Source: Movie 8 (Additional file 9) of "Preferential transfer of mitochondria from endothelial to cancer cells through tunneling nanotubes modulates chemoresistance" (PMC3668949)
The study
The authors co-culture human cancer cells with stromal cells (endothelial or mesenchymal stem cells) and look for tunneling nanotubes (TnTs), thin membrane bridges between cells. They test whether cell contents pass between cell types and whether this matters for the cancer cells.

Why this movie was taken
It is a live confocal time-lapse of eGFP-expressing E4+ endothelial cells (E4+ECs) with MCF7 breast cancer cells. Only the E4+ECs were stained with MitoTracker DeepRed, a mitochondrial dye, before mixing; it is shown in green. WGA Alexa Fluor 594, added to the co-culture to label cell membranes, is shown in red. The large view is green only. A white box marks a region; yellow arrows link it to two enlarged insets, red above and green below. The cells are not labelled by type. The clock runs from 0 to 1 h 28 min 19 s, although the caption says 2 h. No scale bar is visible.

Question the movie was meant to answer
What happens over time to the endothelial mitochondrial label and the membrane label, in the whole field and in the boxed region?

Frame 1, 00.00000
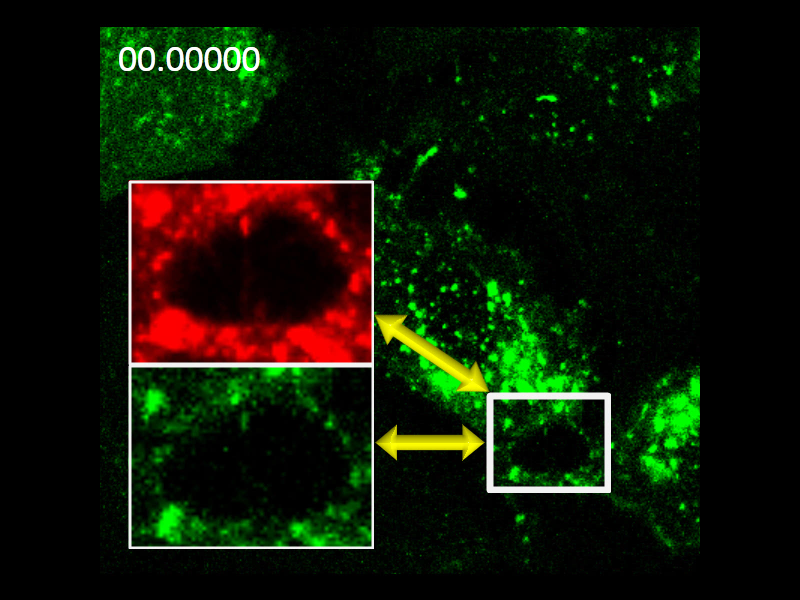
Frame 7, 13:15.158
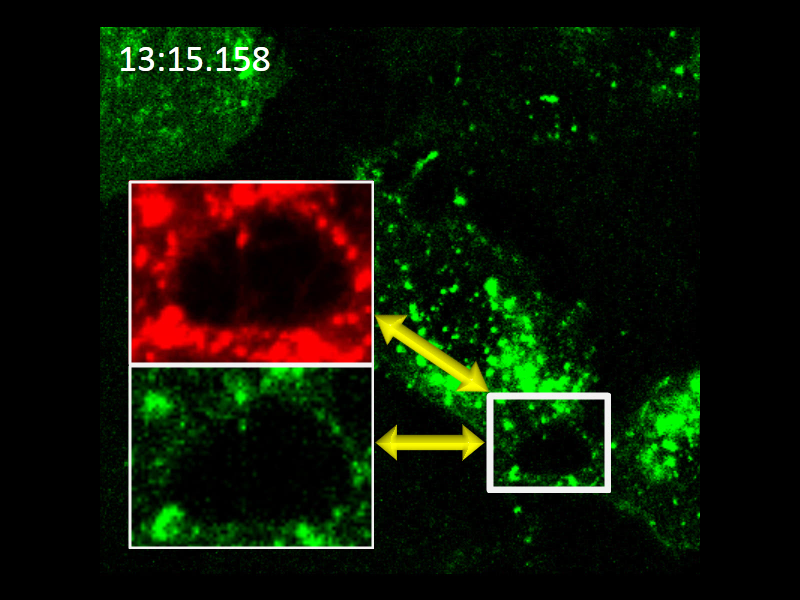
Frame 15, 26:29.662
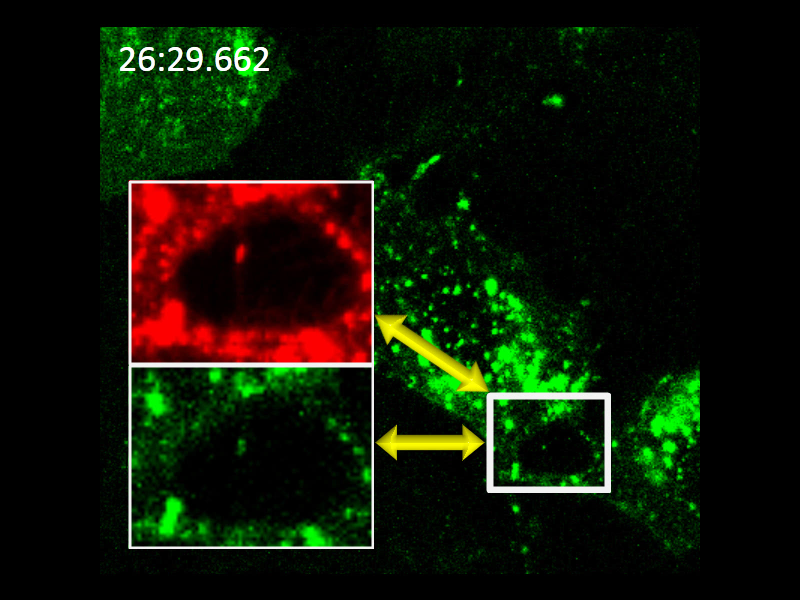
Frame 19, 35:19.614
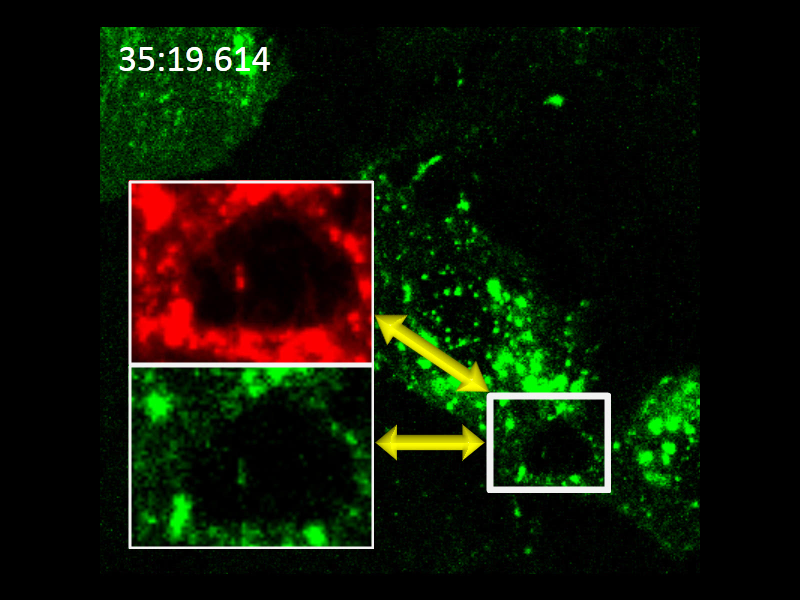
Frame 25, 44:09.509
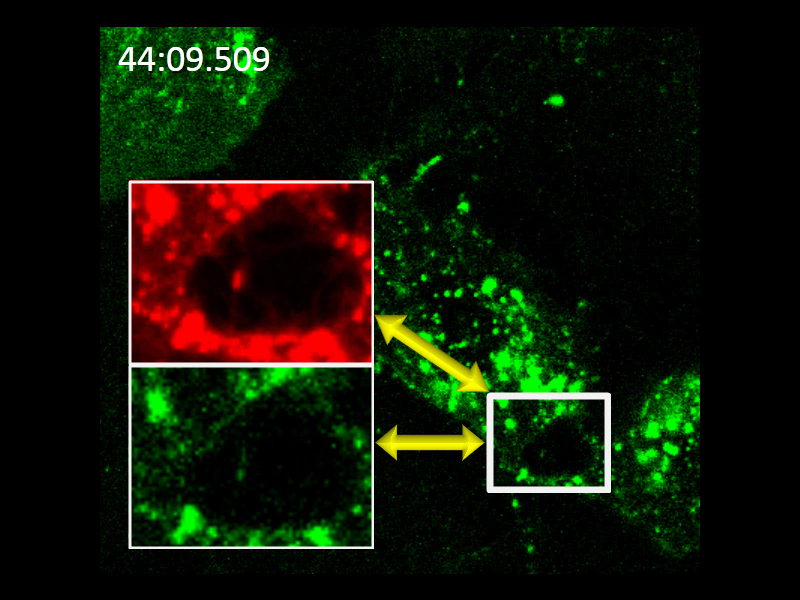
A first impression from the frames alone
A WGA-positive body carrying weak MitoTracker signal leaves one rim and creeps along a single strand almost to the far rim. Seen: a spur at the rim becomes a free body by about 22 min, passes midway by about 31 min, pauses until about 44 min, then moves on and stalls just short of the far rim by 1 h 19 min. Weak MitoTracker signal follows it, and no arrival is visible. Known: nanotubes can carry organelles, and microtubule motors usually move cargo much faster than this. Inference: it could be cargo in a nanotube, a membrane bulge carried by membrane or actin flow, or an endosome creeping in a groove over a nucleus. This is the event closest to mitochondrial transfer in the movie, but the cargo and compartment are unidentified.

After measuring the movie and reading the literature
Membrane-rich speck creeps along bridge, mitochondrial identity unproven
In this one movie, one membrane-stained speck creeps along one thin strand for over an hour, as the authors reported, but its faint "mitochondrial" signal largely follows the membrane stain, so the movie does not show whether the speck is a mitochondrion.

What cannot be decided comes first. No WGA-only control in the DeepRed channel, genetic mitochondrial marker, nuclear dye or cell label exists for this movie, so cargo, compartment and direction between cell types are untested. Everything below rests on one body, one strand, one movie.

The motion is real. A WGA-bright spur at the upper rim of a dark oval becomes a free body, moves along one strand, stands still from 31 to 44 min and nearly reaches the lower rim. It goes from about 40 to 142 inset pixels in 84 min, against at most 2 pixels of drift along that axis. Arrival is not seen. The body is double at 31-40 min, and from 57 to 79.5 min a smaller granule stays put while the larger advances.

The authors report this event: Fig. 4B shows the strand and six arrowed frames of the spot, described as MitoTracker-stained material moving in a nanotube. The finding is not new.

Whether the spot is a mitochondrion is open. On one side, the insets are near-copies (r about 0.82 overall, 0.85-0.88 unsaturated), the strand ahead of the body carries green signal at 6 of 7 time points, each weak, and Fig. 4A shows the MitoTracker channel along tubes and a cancer-cell outline. That suits dye overlap or membrane-bound dye. On the other side, the body is greener than same-frame matched vesicles in 17 of 18 states, the strand ratio is about half the body's, and vesicle ratios vary several-fold. Clipped red, noise and a curved green-red relation could explain these, but they keep true DeepRed content possible. I put mostly WGA-linked signal at 55% and a mitochondrion at 25%.

Speed does not settle it, since there is no scale. At an assumed scale it is a few nm/s, below mean nanotube mitochondria (17.5 nm/s) and actin flow (1-5 µm/min). A WGA body also moves along a strand in 1 of 4 other independent movies, by eye, without MitoTracker (S6.avi). S8.avi duplicates this movie.

The oval is probably a gap, from Fig. 4B and the filaments crossing it, but the inset-corner comparison did not confirm this.

Conclusion: observation confirmed and already published. Nearest paper beyond the source is PMC11035862, which already shows slow puncta, parting mitochondria and dye contamination in nanotubes. What remains is a caution about one example, not a new phenomenon.

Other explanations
1. Mitochondrion carried through a nanotube (authors' reading), about 25%. For: spot in the DeepRed channel, ratio above matched vesicles in 17 of 18 states, ratio twice that of the empty strand, slow nanotube mitochondria are published (17.5 nm/s; 3.8 nm/s after nocodazole). Against: empty strand positive at 6 of 7 points, strong WGA on the same body, no entry seen (0 of 1), cells not identified.
2. External particle or membrane patch drawn by actin retrograde flow, about 12%. For: one-way motion, WGA labels surface. Against: reported flow 1-5 µm/min is faster than the assumed-scale speed; long pause; second granule staying behind. Untested.
3. Endosome in a groove over a nucleus, about 8%. For: granules rim the oval; the oval is darker than the inset corner. Against: filaments across it and Fig. 4B context. No nuclear dye.
4. Drift, focus or splicing as cause of the motion: rejected.

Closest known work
Nearest: PMC3668949 (opened), same event in Fig. 4B; what is left is only the trailing granule, the pause and the doubt about cargo identity.
PMC5833423 (opened, passages): genetically labelled mitochondria in nanotubes, mean 17.5 nm/s, slower without microtubules; better marker, other cells.
PMC11035862 (opened, passages): mitochondria, Nile Red puncta (0.76 µm/min) and WGA vesicle-like structures in TNTs, a mitochondrion dividing inside a TNT with parts separating, and dye contamination corrected by lifetime; so parting bodies and dye overlap are already known kinds.
PMC4572865 (opened, passages): TMRM mitochondria in TNTs, maximum about 80 nm/s.
PMC2518865 (opened, passages): particles on filopodia at 2.2 µm/min with retrograde flow.
PMC10917768 (opened, passages): MitoTracker Red not specific in transfer assays; different dye.
PMC13030966, PMC5400557 (not opened, search abstracts only): MitoTracker passing without mitochondria; endolysosome and mitochondria traffic in cancer TnTs.

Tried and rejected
Speeds from raw frame numbers: rejected, frames repeat and panels update out of step. Drift: rejected. Proof of fixed-ratio bleed-through: failed; vesicle ratios vary, the body is above matched vesicles in 17 of 18 states and the strand ratio is about half the body's. Strand between the granules: ratio 0.06-0.59 over 4 states, set aside for halo and noise. Time-averaged strand green (7.2 versus 1.9) may include halo, so not relied on. Gap test by inset corner: did not confirm. S8.avi as a control: it is this movie. Absolute speed: no scale.

